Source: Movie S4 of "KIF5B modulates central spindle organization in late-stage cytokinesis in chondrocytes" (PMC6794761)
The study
The authors remove KIF5B, the ubiquitously expressed heavy chain of the microtubule motor kinesin-1, from mouse growth plate chondrocytes, or knock it down in the mouse chondrogenic cell line ATDC5, and examine growth plate structure and cell division.

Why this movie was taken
It follows microtubules live in a dividing ATDC5 cell stably expressing an shRNA against Kif5b (sh-Kif5b). The cell expresses GFP-tubulin (green), which reports tubulin and microtubules. A separate movie (Movie S3) shows a control sh-ctl cell. This is a single-panel confocal time-lapse (spinning disk) in one colour. The printed clock runs from 0.00 to 146.00, with no unit shown, probably minutes. The caption says frames were acquired every 1 min, but 74 frames over this clock range suggest steps of about 2, so the exact interval is uncertain. No scale bar is visible in the frames shown.

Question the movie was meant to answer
How are microtubules organised over time in a dividing cell with reduced KIF5B, and how does the division proceed?

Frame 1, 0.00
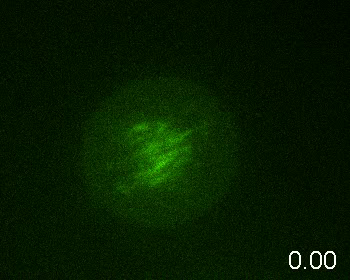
This ATDC5 chondrogenic cell is in mitosis: it has rounded up, and its microtubules are gathered into a spindle-like array in the middle of a nearly circular cytoplasm. GFP-tubulin marks both polymer and free subunits, so the bundles report spindle microtubules and the dim haze out to the cell edge is mostly unpolymerised tubulin. Chromosomes, centrosomes and membrane are unlabelled.

Normally, microtubules from two poles capture and align the chromosomes. At anaphase the chromosomes are pulled apart, antiparallel microtubules form a midzone that helps position the cleavage furrow, and the leftover bundle is compacted into a midbody until abscission. Kinesin-1, whose heavy chain here is KIF5B, walks toward microtubule plus ends carrying cargo, and in fly cells also slides microtubules against one another (PMC4736040). The shRNA lowers KIF5B, so the movie tests which of these steps still work.

Several roughly parallel bundles run along one oblique axis, with shorter pieces lying off to one side, and they do not converge on two clear poles. Parallel bundles of this kind probably mean late metaphase or anaphase: the control sh-ctl cell also starts with parallel bundles, but between two visible poles, and widens into a midzone without passing through an earlier stage. The looser array here could reflect KIF5B loss, a tilted spindle, or poles outside this dim confocal plane; one frame cannot separate these.

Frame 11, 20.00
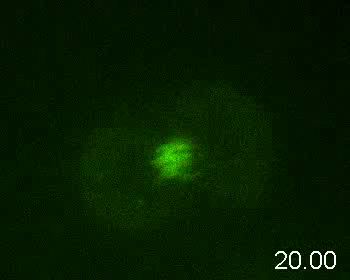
The cell has passed through anaphase and is now in cytokinesis, with a furrow squeezing its central microtubules into a compact bundle between two forming daughters. It stayed nearly round until about clock 10, lengthened along the bundle axis by 14, was notched at the sides by 16, and is clearly two-lobed at 20. The bundles drew into a dense band across the cell's middle, then narrowed as the furrow closed in. This fits antiparallel midzone microtubules being gathered by the actomyosin ring, which is unlabelled here.

Small tubulin foci lie near one end of the cell at 10 and well inside the opposite daughter at 16. They sit on either side of the midzone along the division axis, so they are probably the two spindle poles or their remaining asters, caught only when they cross this plane.

Despite the Kif5b shRNA, this cell builds a midzone and starts a furrow at the expected place, at about the same clock time as the control cell. Residual KIF5B or other motors may suffice, so any defect may lie later, in midbody maturation or abscission.

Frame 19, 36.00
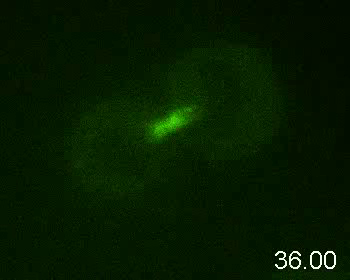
The cell has finished most of its furrowing and now holds its two daughters together by an intercellular bridge packed with microtubules. Compaction was fast: the broad midzone of separate bundles narrowed to about half its width, into a single rod along the division axis, between clock 20 and about 26. The rod then kept its length, about a third of the mother cell's diameter, and its width through 36, so ingression has probably reached the point where the packed microtubules resist further squeezing.

In other animal cells, PRC1 and centralspindlin, which contains the kinesin MKLP1, crosslink these antiparallel microtubules (PMC4557309). HeLa cells depleted of KIF5B still form midbodies that contain centralspindlin, though enlarged and less compact (PMC10390626), so reduced KIF5B need not block compaction here.

The rod showed a dim gap at 34 but was continuous again at 36. The control cell has a lasting gap in its bundle from about 24, so this is more likely the crowded overlap zone coming into view than severing. From about 24 both daughters show a dimmer interior inside a brighter rim, probably chromosome masses or re-forming nuclei excluding tubulin. Both are still round with no visible interphase array, so abscission and respreading lie ahead.

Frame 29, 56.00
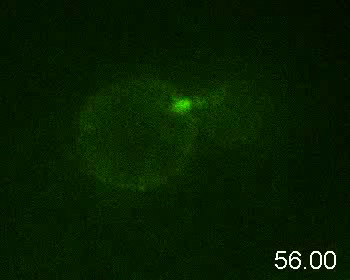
The bridge is maturing into a midbody: its microtubule rod has resolved into two dense arms flanking a narrow dim gap, clear at clock 48 to 52. In other animal cells this gap marks the Flemming body, where antiparallel microtubules overlap amid dense crosslinking protein, so it need not mean cut microtubules. The gap also appeared at 40, as it had at 34. The control cell shows it steadily from about 24, so here the gap is either slower to form or often hidden by tilt.

By 56 one arm remains bright while its partner is faint. One-sided severing could do this, but the daughter on the faint side has dimmed too and the two arms took turns dimming at 40 and 46, so tilt or focus drift is likelier; abscission is not shown.

The daughters remain rounded and close together, without clear interphase arrays. The in-focus daughter's darker interior is probably a re-forming nucleus excluding tubulin. Reduced KIF5B has therefore not prevented midbody assembly here.

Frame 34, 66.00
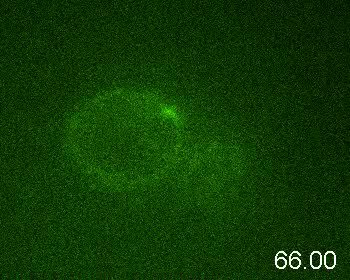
The daughters are still joined by a midbody, and they are shifting around this flexible tether rather than separating. At clock 60 both arms stood out again on either side of the dim gap, so the faint partner at 56 had not been severed. The partner daughter then came into view, pressed against its sister, and moved around it; the bridge followed, tilting at 62, arching at 64 and sloping the other way by 66. Residual cortical contractility probably drives this shifting, since neither cell has flattened to pull on the bridge.

At 58 to 60 a faint tubulin streak ran from the bridge along the contact-facing edge of one daughter, possibly microtubules reaching into its cortex.

By 66 the midbody stands out less from the cytoplasm and only one short segment is distinct. Microtubule disassembly before abscission could do this, but the brighter, noisier background suggests rescaled contrast, and defocus is equally plausible. About 40 clock units after compaction, abscission is still not shown; whether that is slow needs the control.

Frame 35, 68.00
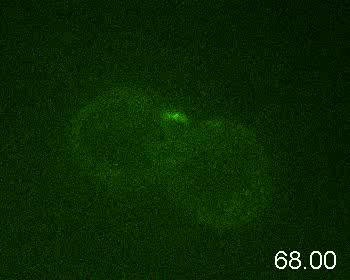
The daughters are still tethered, and the midbody's microtubules remain bundled: the rod again stands out sharply from the cytoplasm, as one short, slightly bowed segment in the notch where the two cells meet. That weakens the idea that microtubules were disassembling at 66, when defocus and rescaled contrast probably hid the rod. The dim central gap is not resolved here, so this frame cannot tell whether both arms are intact.

The partner daughter, only a faint patch at 66, now shows a broad rounded outline about as large as its sister. Growth or spreading could hardly do this in one step, so it has more likely rolled or shifted into the focal plane, while the bridge swung to a shallower slope. The midbody sits at the edge of the contact rather than its centre, as expected if the cells pivot around a flexible tether. Neither cell shows a clear interphase array, and abscission is still not shown.

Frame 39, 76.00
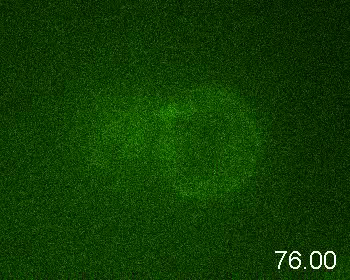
The daughters keep rolling around their shared midbody without flattening or pulling apart. The partner daughter, which sat low against its sister at 68, swung up beside it by 74. The sister, still sharply outlined at 72, then faded to a diffuse patch, probably because it moved out of the focal plane.

The midbody's microtubule bundle shortened from a bowed rod at 68 to a compact spot at 72 to 74, less than half the length of the rod at 50 to 54. Disassembly of its arms before abscission could do this, but so could the bridge tilting toward the viewing axis as the cells pivot, which fits their movement. At 76 only a faint, blurred patch remains against a noisier background. The rod dimmed at 66 and was sharp again at 68, so this fading alone does not show severing.

The partner now has a tubulin-rich rim around a large dim interior, consistent with a re-formed nucleus excluding tubulin. Mitotic exit may therefore be advancing while the cells stay rounded, with abscission still unresolved.

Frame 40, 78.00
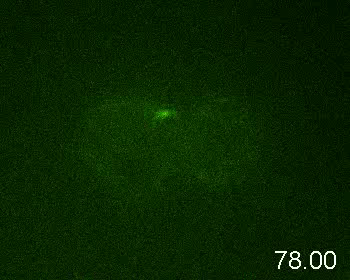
The daughters remain tethered by a midbody whose microtubules are still densely bundled: the faint patch at 76 is again a sharp, bright focus at the same place, in the notch between the two cells. Rebuilding such a bundle in one step is unlikely, so the loss at 76 was most likely defocus, not disassembly or severing. The cytoplasm looks dimmer mainly because the display scales to the bright midbody, so it does not show tubulin being lost from the cells.

The bundle is now a short bar lying roughly along the line between the daughters, with a faint tail bending into one of them. It has probably tilted back toward the focal plane after looking like a spot at 72 to 74. No central gap is resolved, so the state of each arm is unknown.

The partner's rim and dim interior have lost their contrast, leaving the re-formed nucleus suggested at 76 unconfirmed. Abscission is still not shown.

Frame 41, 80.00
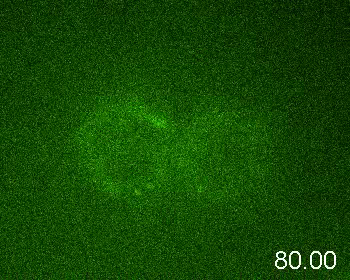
The daughters are still pivoting around their bridge, and a longer stretch of its microtubules now lies in view. The short bar at 78 is replaced by an oblique streak that runs from the notch between the cells along the upper margin of one daughter. A bundle could hardly grow this much and turn in one step, so the bridge has more likely swung, bringing one arm into the focal plane. The streak's far end may be microtubules fanning into that daughter's cortex, as suspected at 58 to 60.

No matching arm is seen on the other daughter's side. One-sided severing would look like this, but so would an arm lying out of focus, and the other daughter is itself faint here. The bright core has also weakened against a noisier background, as at 66 and 76, and both times it returned.

The daughter with the streak shows a tubulin-rich rim around a dimmer interior, probably a re-formed nucleus. Both cells remain rounded, and abscission is still not shown.

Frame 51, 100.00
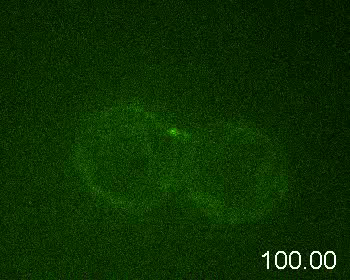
The daughters remain tethered by a midbody with microtubules reaching toward both of them, so the missing arm at 80 was probably out of focus, not severed. At 84 a thin streak ran from the bright bundle to the partner daughter, and by 90 to 94 the bundle spanned the notch between the cells, with a tail along its sister's margin at 90. At 100 a bright spot lies beside a fainter segment on the partner's side, perhaps the two arms around the central gap. Their inequality could be early thinning of one arm or just tilt.

The partner swung lower against its sister by 90, and both then lay near the same focal plane. Each now shows a tubulin-rich rim around a large dim interior, which strengthens the case for re-formed nuclei in both, though without a DNA marker this is inferred.

Nuclear recovery thus seems to run ahead of separation: over 70 clock units after compaction, neither cell has flattened and abscission is still not shown.

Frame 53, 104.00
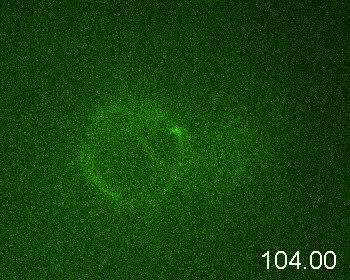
The daughters are still pivoting around a midbody that keeps its dense microtubules. At 102 the dim gap between the bright spot and the fainter segment had closed, leaving one short bar with a bright end and a weaker tail toward the partner. The tail is still only about two fifths as bright as the core, as at 100, so the arms may truly be unequal, or the bridge may be tilted in both frames. By 104 the partner has faded to a diffuse patch while its sister is sharply outlined. This is probably another tilt out of the focal plane, as the whole cell dimmed in one step, and it would also hide the bridge arm on that side, so severing is not shown.

In the sister, a faint tubulin streak now curves from the bundle along the edge facing its partner, probably microtubules fanning from the midbody into the cortex. A second, straight line crosses the sister between a large dim compartment, probably the nucleus, and a smaller dim pocket beside the bundle. It stands clear of the noise, so it is probably microtubules or cytoplasm running along the edge of the nucleus, though a nuclear fold could look similar. The sister remains rounded, with no clear interphase array.

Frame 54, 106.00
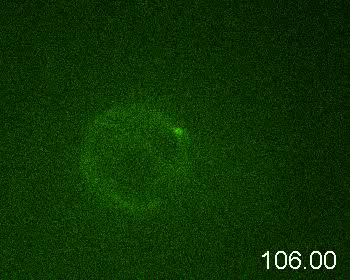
The midbody keeps a dense knot of microtubules at the sister's margin, now seen as a compact spot in the same place where a short, blunt bundle lay at 104. As at 72 to 74, the bridge tilting toward the viewing axis would shorten it this way. Disassembly of the arms, leaving only the core, would look much the same, so the spot alone does not mark a step toward abscission.

The partner daughter has nearly vanished, continuing the fading that began at 104. It has probably moved further out of the focal plane, although dimmer display scaling to the bright midbody adds to this. With the partner's side of the bridge unseen, its connection cannot be judged.

The line across the sister's interior at 104 has weakened to a broad, faint band in about the same place, still separating the large dim interior from a small dim pocket beside the bundle. A strip of cytoplasm or microtubules along the nucleus that has tilted slightly would do this. The sister stays round, with a diffuse tubulin rim and no interphase array.

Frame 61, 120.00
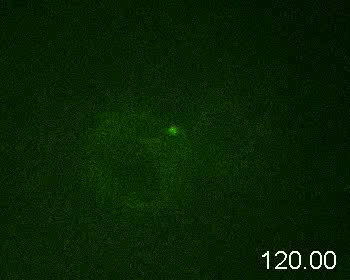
The midbody still holds a dense microtubule bundle between the daughters, and its shape keeps changing as they shift. The spot at clock 106 lengthened slightly into a short bar by 108, its direction turned between 108 and 116, and it was a spot again at 118 to 120. These small reversals fit tilt.

The bundle is nevertheless short throughout, only about a quarter to two fifths of the rod's length at 50 to 54, whatever its direction. Repeated tilt could hide this much, but the outer arms have probably lost microtubules too. The control cell's bundle keeps both arms and about 70 per cent of its early length over the same clock times. A midbody remnant left on the surface after abscission would also look short, so severing is neither shown nor excluded.

The partner returned faintly by 112 to 116, beside its sister, so it had not left. The sister's dim interior, probably its nucleus, now sits away from the bridge, with more tubulin on the bridge side. Both cells stay rounded. The bundle has lasted over 90 clock units since compaction. The control's bundle lasts as long, so persistence alone is not evidence of a defect.

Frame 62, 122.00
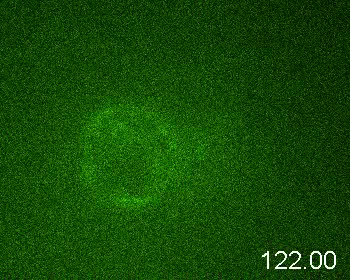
The midbody's dense microtubule bundle has dropped out of view in a single step, leaving only faint, diffuse tubulin patches near the contact between the daughters. Abscission could do this if the remaining microtubules were cut and disassembled, or if the midbody remnant was shed. But the bundle faded similarly at 76 and nearly so at 86 and 98, and came back each time, so a tilt or focus shift remains the likelier reading until it stays away for several frames.

The sister's rim looks brighter mainly because the display no longer scales to the bundle, so it does not show tubulin released from the midbody into the cytoplasm. Its tubulin is concentrated in a band at the margin away from the bridge and in patches along the outer side, around a dimmer interior that is probably the nucleus. Individual microtubules are not resolved, so this is not evidence of an interphase array. The sister is still rounded, and the partner is only a faint haze beside it.

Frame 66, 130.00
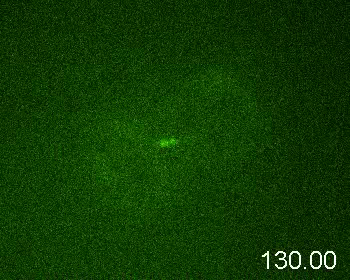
The daughters still share a dense midbody bundle, so its disappearance at 122 was not disassembly or loss. It stayed out of view at 124, showed as a faint spot and then a short streak at the contact at 126 to 128, and was bright again at 130. When both daughters were sharply outlined at 128 the bundle was weak, and now that it is bright they are diffuse. The bridge probably lies at a different height from the cells' widest plane, so small tilts or focus shifts trade one for the other.

The bar at 130 looks like two unequal segments with a slight dip between them, possibly the two arms around the central gap, though this is near the noise. No longer arms extend into either cell, so a severed remnant remains possible.

By 128 the partner again shows a full round outline touching its sister. The sister's dim interior, probably its nucleus, still sits away from the bridge. Over 100 clock units after compaction, neither cell has visibly flattened or pulled away.

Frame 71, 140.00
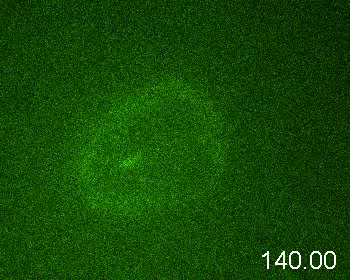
The two daughters appear to be merging back into one cell, which would mean cytokinesis is failing by furrow regression. At clock 132 they were still two rounded lobes with the midbody at their junction. They drew closer at 134 and shared an elongated outline at 136, with two dim interiors still apart. At 138 only a shallow dent remained on one side, and by 140 they lie within one egg-shaped outline broader than either lobe had been, with no clear boundary between them. The microtubule bundle, out of view at 136, returned at 138 and now lies inside this outline, toward the sister's end, rather than in a notch.

If the bridge was never cut, its membrane could detach from the midbody and reopen, leaving one, probably binucleate, cell. A severed remnant would not allow this. However, these cells have rolled repeatedly, and one daughter lying over the other could look similar; without a membrane marker, fusion is possible but unproven.

A late failure has precedent: in this study's phase-contrast movie of a Kif5b-deleted chondrocyte, the narrow bridge visibly widens and the two daughters become one. In HeLa cells, KIF5B depletion slows delivery of ALIX, TSG101 and CHMP4B to the midbody and delays abscission (PMC10390626), so poor cargo delivery could leave a bridge uncut here too.

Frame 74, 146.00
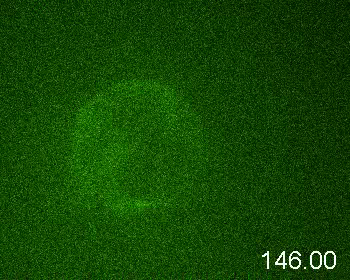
The two daughters end the movie within one rounded outline, which keeps furrow regression possible. The outline rounded up gradually: at 142 to 144 a blurred, tubulin-rich lobe still bulged on the sister's side, and by 146 it is drawn in. The final outline is about 10 to 25 per cent wider than any single daughter seen in focus and close to the mother's width at clock 0, as a merged cell should be. The blurred lobe could instead be the sister slipping out of focus beneath a flattening partner. The partner stayed a haze from about 104 to 124 and then reappeared as a separate lobe, so five frames without separation do not prove fusion.

The midbody's bundle blurred at 142 and was a faint patch inside the outline at 144. By 146 a short tubulin streak lies along the cell margin, well away from that patch, a trace of which persists. The streak could be the midbody carried to the edge as the cell turned, or a separate set of cortical microtubules; the jump is too large to follow.

The broad dim interior probably holds nuclear material, but two nuclei are not resolved, so binucleation is unconfirmed. This sh-Kif5b cell built a midzone and midbody, yet showed no clear abscission or respreading by 146. The control cell also keeps its midbody bundle to 146, but its daughters lose their round outlines after about 104 and stay apart. The difference therefore lies late in cytokinesis, though one cell of each kind cannot tie it to KIF5B.

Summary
A dividing cell uses spindle microtubules to separate its chromosomes, then gathers antiparallel microtubules into a midzone that the actomyosin ring compresses into a midbody, where abscission normally follows. This sh-Kif5b cell began rounded, with loose parallel GFP-tubulin bundles (clock 0), probably late metaphase or anaphase. It elongated by 14, furrowed by 16 and was two-lobed at 20. Its midzone compacted into a rod by about 26, and two arms around a dim gap marked a midbody by 48 to 52. Dim interiors from about 24 suggest chromosomes or re-forming nuclei excluding tubulin.

From about 60 to 130 the rounded daughters shifted around the midbody, whose bundle repeatedly faded and returned, mostly through tilt or defocus. Between 54 and about 70 it also shortened to less than half its length and stayed short. After 132 the two lobes gave way to one outline, egg-shaped at 140 and nearly round at 146. That outline is wider than any single daughter in focus (by 10 to 25 per cent) and nearly as wide as the mother, which favours furrow regression, but a blurred lobe at 142 to 144 means a hidden daughter is not excluded.

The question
The movie answers partly. It shows the microtubule sequence well: parallel bundles (0), compressed midzone (20), rod (26 to 36), two-armed midbody (48 to 52) and a short dense bundle to about 138. Reduced KIF5B did not stop furrowing or midbody assembly in this cell, and the control sh-ctl cell furrows at about the same clock time. The control differs in showing clear poles, a lasting central gap from about 24, and a two-armed bundle that never drops out of view. Its daughters lose their round outlines after about 104, probably as they spread, and stay apart. The control's bundle also lasts to 146, so neither movie shows abscission. Spindle assembly before clock 0 is missing, the poles appear only as passing foci, and the final state is ambiguous in one dim plane. With one cell of each kind and uncertain residual KIF5B, a late defect is suggested but cannot be attributed to KIF5B from this movie alone.

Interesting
1. The daughters' separate lobes disappeared after 132. This could be furrow regression giving a binucleate cell, or one daughter passing above the other. Confidence in regression is moderate: the study's Kif5b-deleted chondrocyte visibly re-merges after forming a bridge, and KIF5B depletion in HeLa cells delays abscission and raises multinucleation (PMC10390626). Z-stacks with membrane and DNA markers would decide, and photoactivating a cytoplasmic dye in one lobe would test continuity.

2. Both daughters stayed round long after nuclei seemed to re-form, and no interphase array was resolved. Mitotic exit may be uncoupled from respreading, perhaps through weak adhesion, persistent contractility or phototoxicity. Rounding may itself matter, because in human fibroblasts abscission depends on adhesion (PMC5823655). I am fairly sure of the rounding, less of the nuclei. Adhesion, myosin and nuclear-envelope reporters, with shRNA-resistant KIF5B rescue, would test it.

3. The bundle persisted for over 100 clock units after compaction, as the control's did, but shortened further, to about a third of its early length against two thirds in the control. Arm microtubules may have been lost, tilt may hide them, or a severed remnant may remain. In HeLa cells the microtubules are cut on average 90 min after furrow ingression and the membrane later (PMC10908825), so a persistent bundle is a weak sign of delay. Imaging the ESCRT-III protein CHMP4B, whose arrival needs KIF5B in HeLa cells for normal timing (PMC10390626), with a membrane marker would help separate these.

